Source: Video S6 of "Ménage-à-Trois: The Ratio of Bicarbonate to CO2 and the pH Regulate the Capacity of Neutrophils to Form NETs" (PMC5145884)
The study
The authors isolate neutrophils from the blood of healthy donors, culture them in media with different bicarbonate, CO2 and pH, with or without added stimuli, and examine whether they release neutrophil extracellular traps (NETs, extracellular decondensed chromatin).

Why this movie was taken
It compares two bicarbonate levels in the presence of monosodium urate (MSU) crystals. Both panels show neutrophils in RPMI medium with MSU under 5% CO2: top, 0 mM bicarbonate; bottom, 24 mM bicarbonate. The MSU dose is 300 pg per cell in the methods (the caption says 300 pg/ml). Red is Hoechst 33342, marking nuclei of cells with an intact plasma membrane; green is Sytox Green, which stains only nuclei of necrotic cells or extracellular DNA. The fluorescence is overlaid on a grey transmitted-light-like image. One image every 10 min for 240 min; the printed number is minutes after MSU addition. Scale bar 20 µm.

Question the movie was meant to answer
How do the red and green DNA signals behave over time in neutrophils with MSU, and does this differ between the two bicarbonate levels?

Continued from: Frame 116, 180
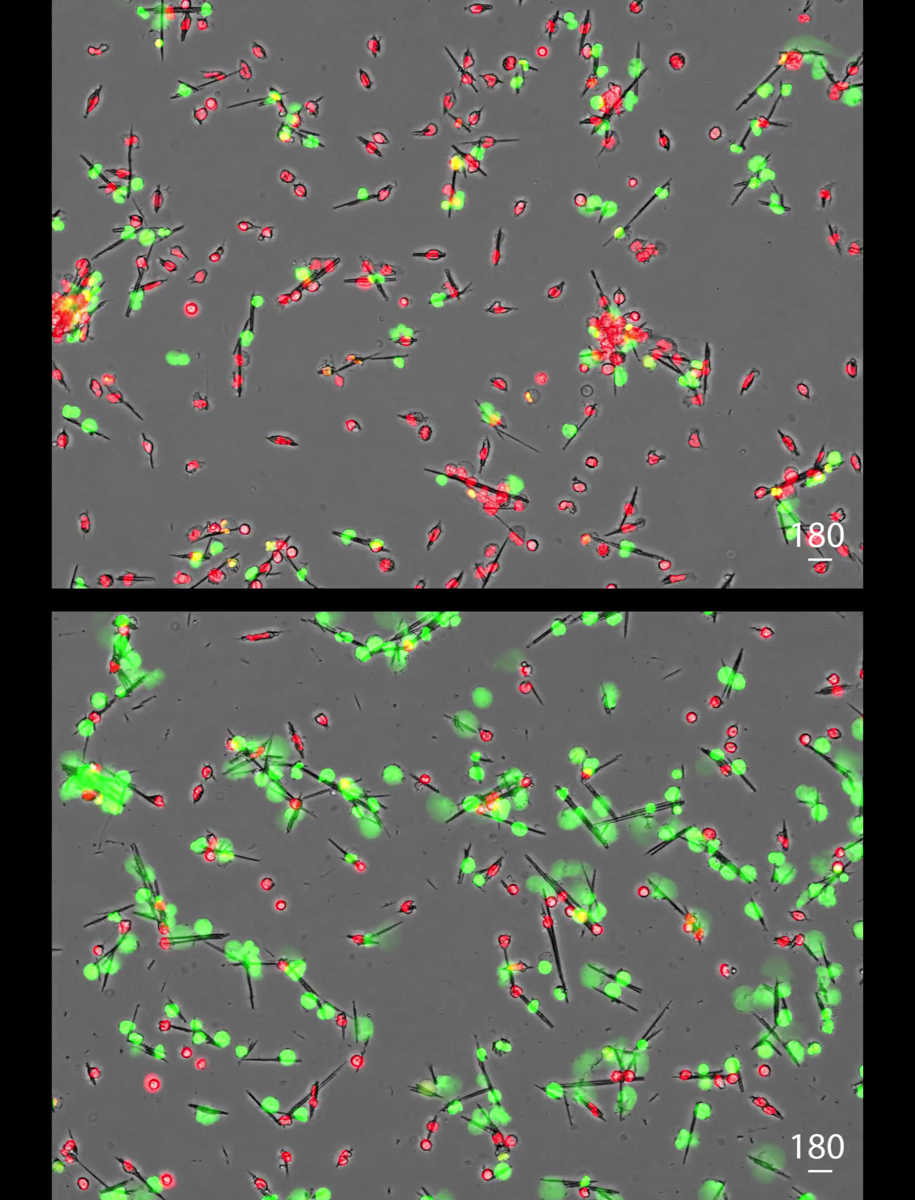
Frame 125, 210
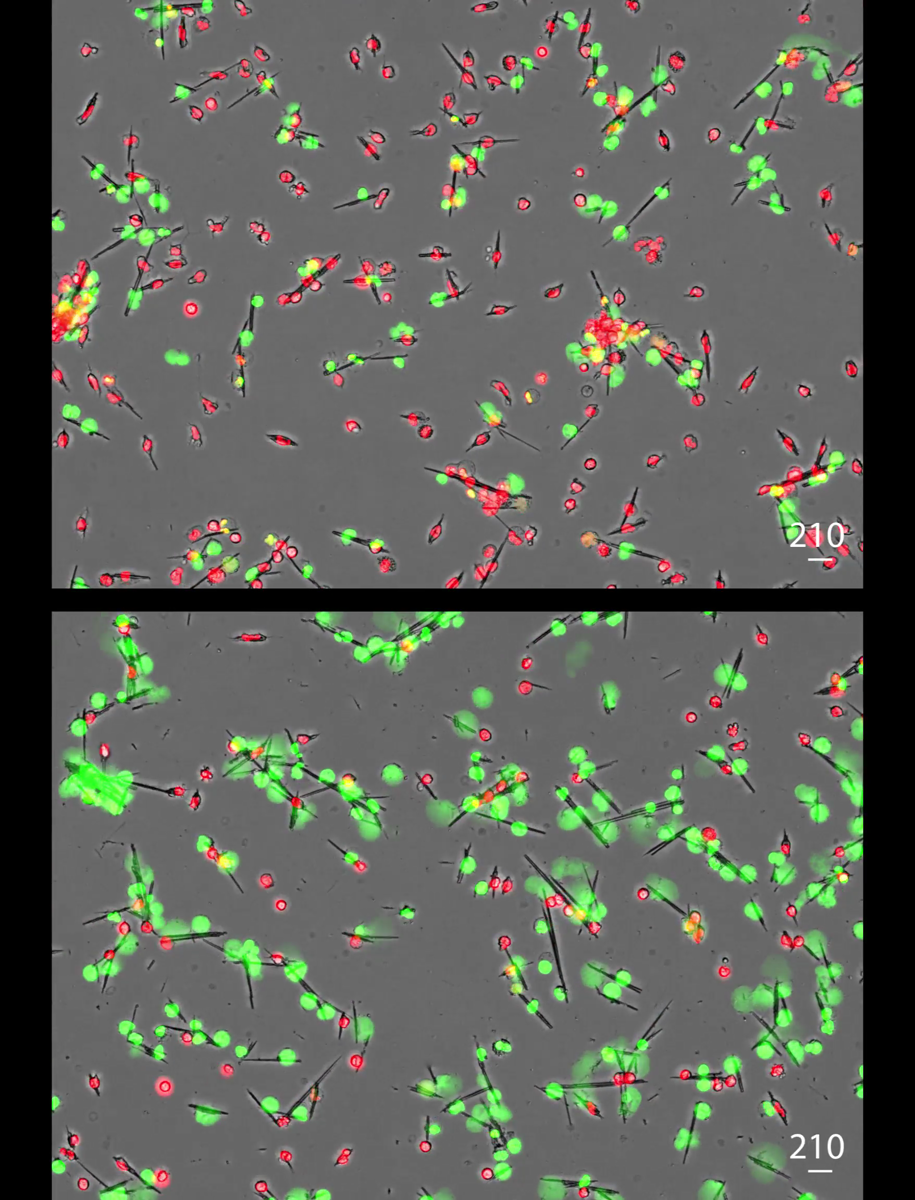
Neutrophils in the two media now lose membrane integrity at similar rates, about a dozen or so more in each field since 180 minutes, so the gap has stopped widening but is not closing. With bicarbonate these deaths come from far fewer survivors. In a crystal cluster without bicarbonate that living cells have reshaped around a long needle, several nuclei newly carry both dyes, and Sytox is spreading through the two big clumps. These are no longer as well protected as I described, so low bicarbonate probably delays death as well as limiting swelling. Swelling there is slow rather than absent: broad Sytox-positive globes now sit on the rim of one clump, while two small nuclei on another needle go from both dyes to mainly Sytox with little enlargement.

With bicarbonate, one needle-bound cell takes up Sytox by 190 minutes and leaves compact fragments; another, packed with crystals, stays intact at 200 and is compact and Sytox-positive by 210. The second may still swell, but the first suggests some late deaths resemble simple necrosis. Older globes keep their size, and the DNA smear stays with its needle as the needle turns, supporting attachment. Most crystal-free cells in both media stay intact.

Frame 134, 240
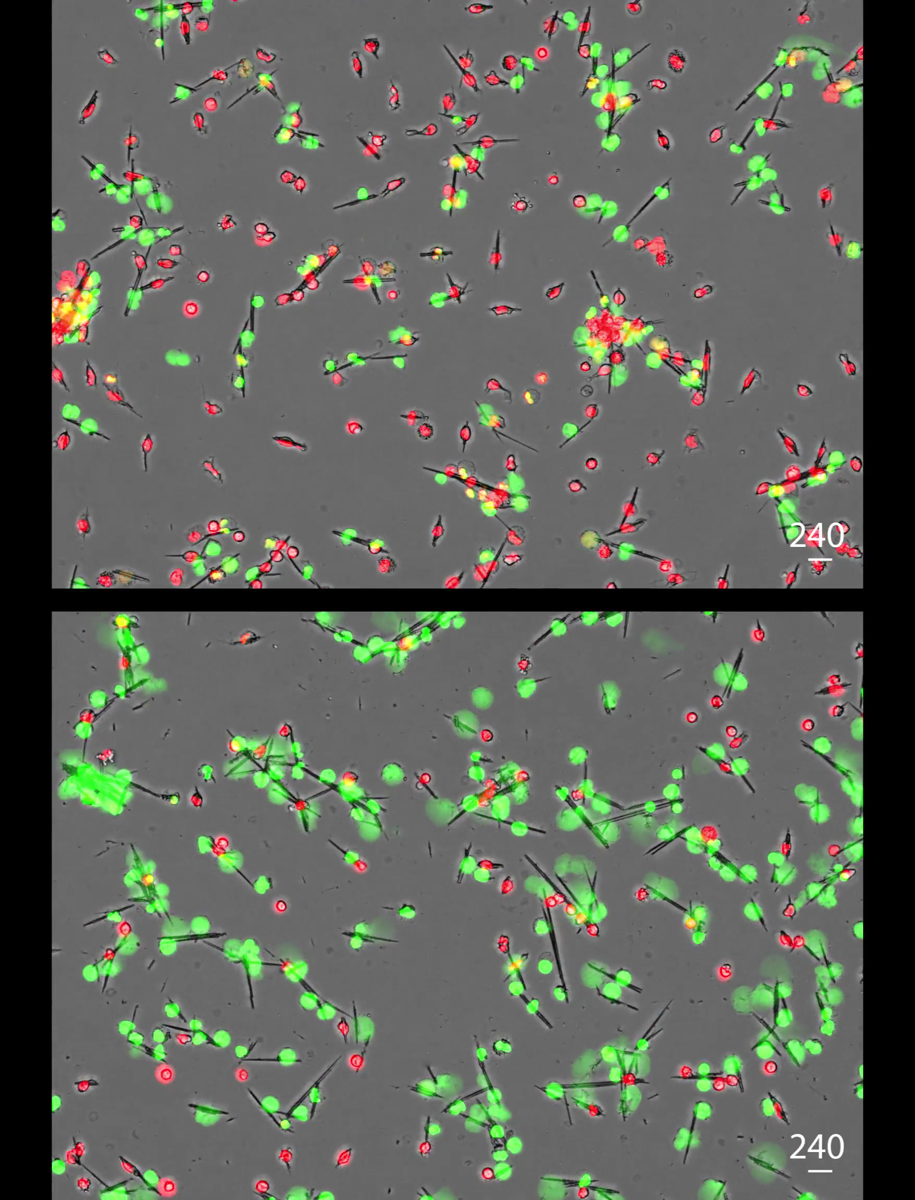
Neutrophils with bicarbonate are still dying by more than one route, few as the intact crystal-bound cells now are. One round cell with no visible needle is intact at 210 minutes, a small Sytox-positive body by 220 and a wider, irregular one by 240; a short dark rod lies against it once it has died, perhaps a crystal it had swallowed. Another cell with a thin crystal follows a similar course. Late death can therefore still include chromatin loosening, and cells that look crystal-free are not always spared. Others, including one at a needle's tip, stay small, as does a crystal-laden cell already Sytox-positive at 210. A cell beside the DNA smear also dies, while the smear stays on its needle.

Without bicarbonate, several neutrophils turn granular and stain weakly with both dyes, and Sytox increases in the big clumps, with swollen globes on one rim and in the reshaped cluster. The typical dead nucleus there is now about 13 µm wide against 16 µm with bicarbonate. Many living cells remain stretched around crystals. After four hours, a little over 40% of nuclei are Sytox-positive without bicarbonate and nearly three-quarters with it. Low bicarbonate thus reduces membrane failure and slows and limits swelling; whether bicarbonate itself or pH is responsible remains open, and compact Sytox-positive nuclei should not be counted as NETs.

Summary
Neutrophils gather and probably engulf MSU crystals, which can provoke death; their chromatin then either loosens or stays compact. The bicarbonate medium is 24 mM by the caption but 48 mM on the movie's title card. At 0 minutes both populations are almost entirely intact. By 30 minutes cells without bicarbonate have collected nearly all loose needles and those with it about half, with few deaths in either. By 60 minutes similar numbers are Sytox-positive, but with bicarbonate the nuclei are swollen, while without it most are small and carry both dyes. From 90 minutes death also diverges. By 120 minutes many crystal-bound nuclei with bicarbonate are Sytox-positive globes, often as wide as a whole cell, and a large clump is mostly Sytox-positive. Deaths then slow as fewer intact cells remain, and older globes keep their size. Without bicarbonate, dead nuclei swell slowly over an hour or two, to about 13 µm against 16 µm at 240. Large clumps stay mainly Hoechst-stained until about 180 minutes, then gain Sytox. Many cells without visible crystals survive in both media.

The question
Hoechst-only nuclei decline and Sytox-positive nuclei increase in both media, but further with bicarbonate, where they also swell sooner and more. The movie answers this clearly for these two fields. The approximate Sytox-positive share, without versus with bicarbonate, is 13 and 17% at 60 minutes, 30 and 49% at 120, 32 and 62% at 150, and 43 and 73% at 240; the gap is full by 150 and then holds. Clumps make these counts rough. Whether bicarbonate promotes NETs is answered only partly. Swollen globes, DNA spreading before rupture and occasional smears suggest decondensed chromatin, but Sytox also marks necrosis, and long threads are not evident. This movie has no crystal-free controls or replicate fields and cannot separate bicarbonate from pH. In the study's companion movies without crystals, Sytox-positive bodies are also more numerous at 48 than 0 mM bicarbonate, and at pH 7.8 than 6.6 without bicarbonate, so crystals are not essential to the difference and pH alone may contribute.

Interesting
First, bicarbonate may change the route of death. With it, several cells spread Hoechst-stained DNA across the cell before or as Sytox enters (110–130 and 140–180 minutes), the order seen in PMA-induced NET formation [PMC6138659]. Without it, most new deaths start as compact nuclei carrying both dyes, though one cell at 130–150 minutes spreads first. MSU can also kill by necroptosis with NET-like DNA release [PMC5670218]. Confidence is moderate, given ten-minute sampling; faster imaging with membrane and histone labels, plus PAD4, elastase or MLKL inhibitors, would test it.

Second, globes with bicarbonate level off at about 15 µm, mostly within an hour of Sytox entry, while nuclei without it swell more slowly and some never do. Remaining cell structures may confine the DNA, and bicarbonate or pH may set how fast it loosens. The plateau is clear, its cause a guess; measure nuclear volume at matched pH with varied bicarbonate, and add DNase.

Third, death follows crystal contact but is uneven: neighbours on one needle differ, and occasional cells without visible crystals die. Swallowed crystal load may decide. Confidence is low to moderate; polarised-light tracking of crystals per cell, with uptake inhibitors, could test it.

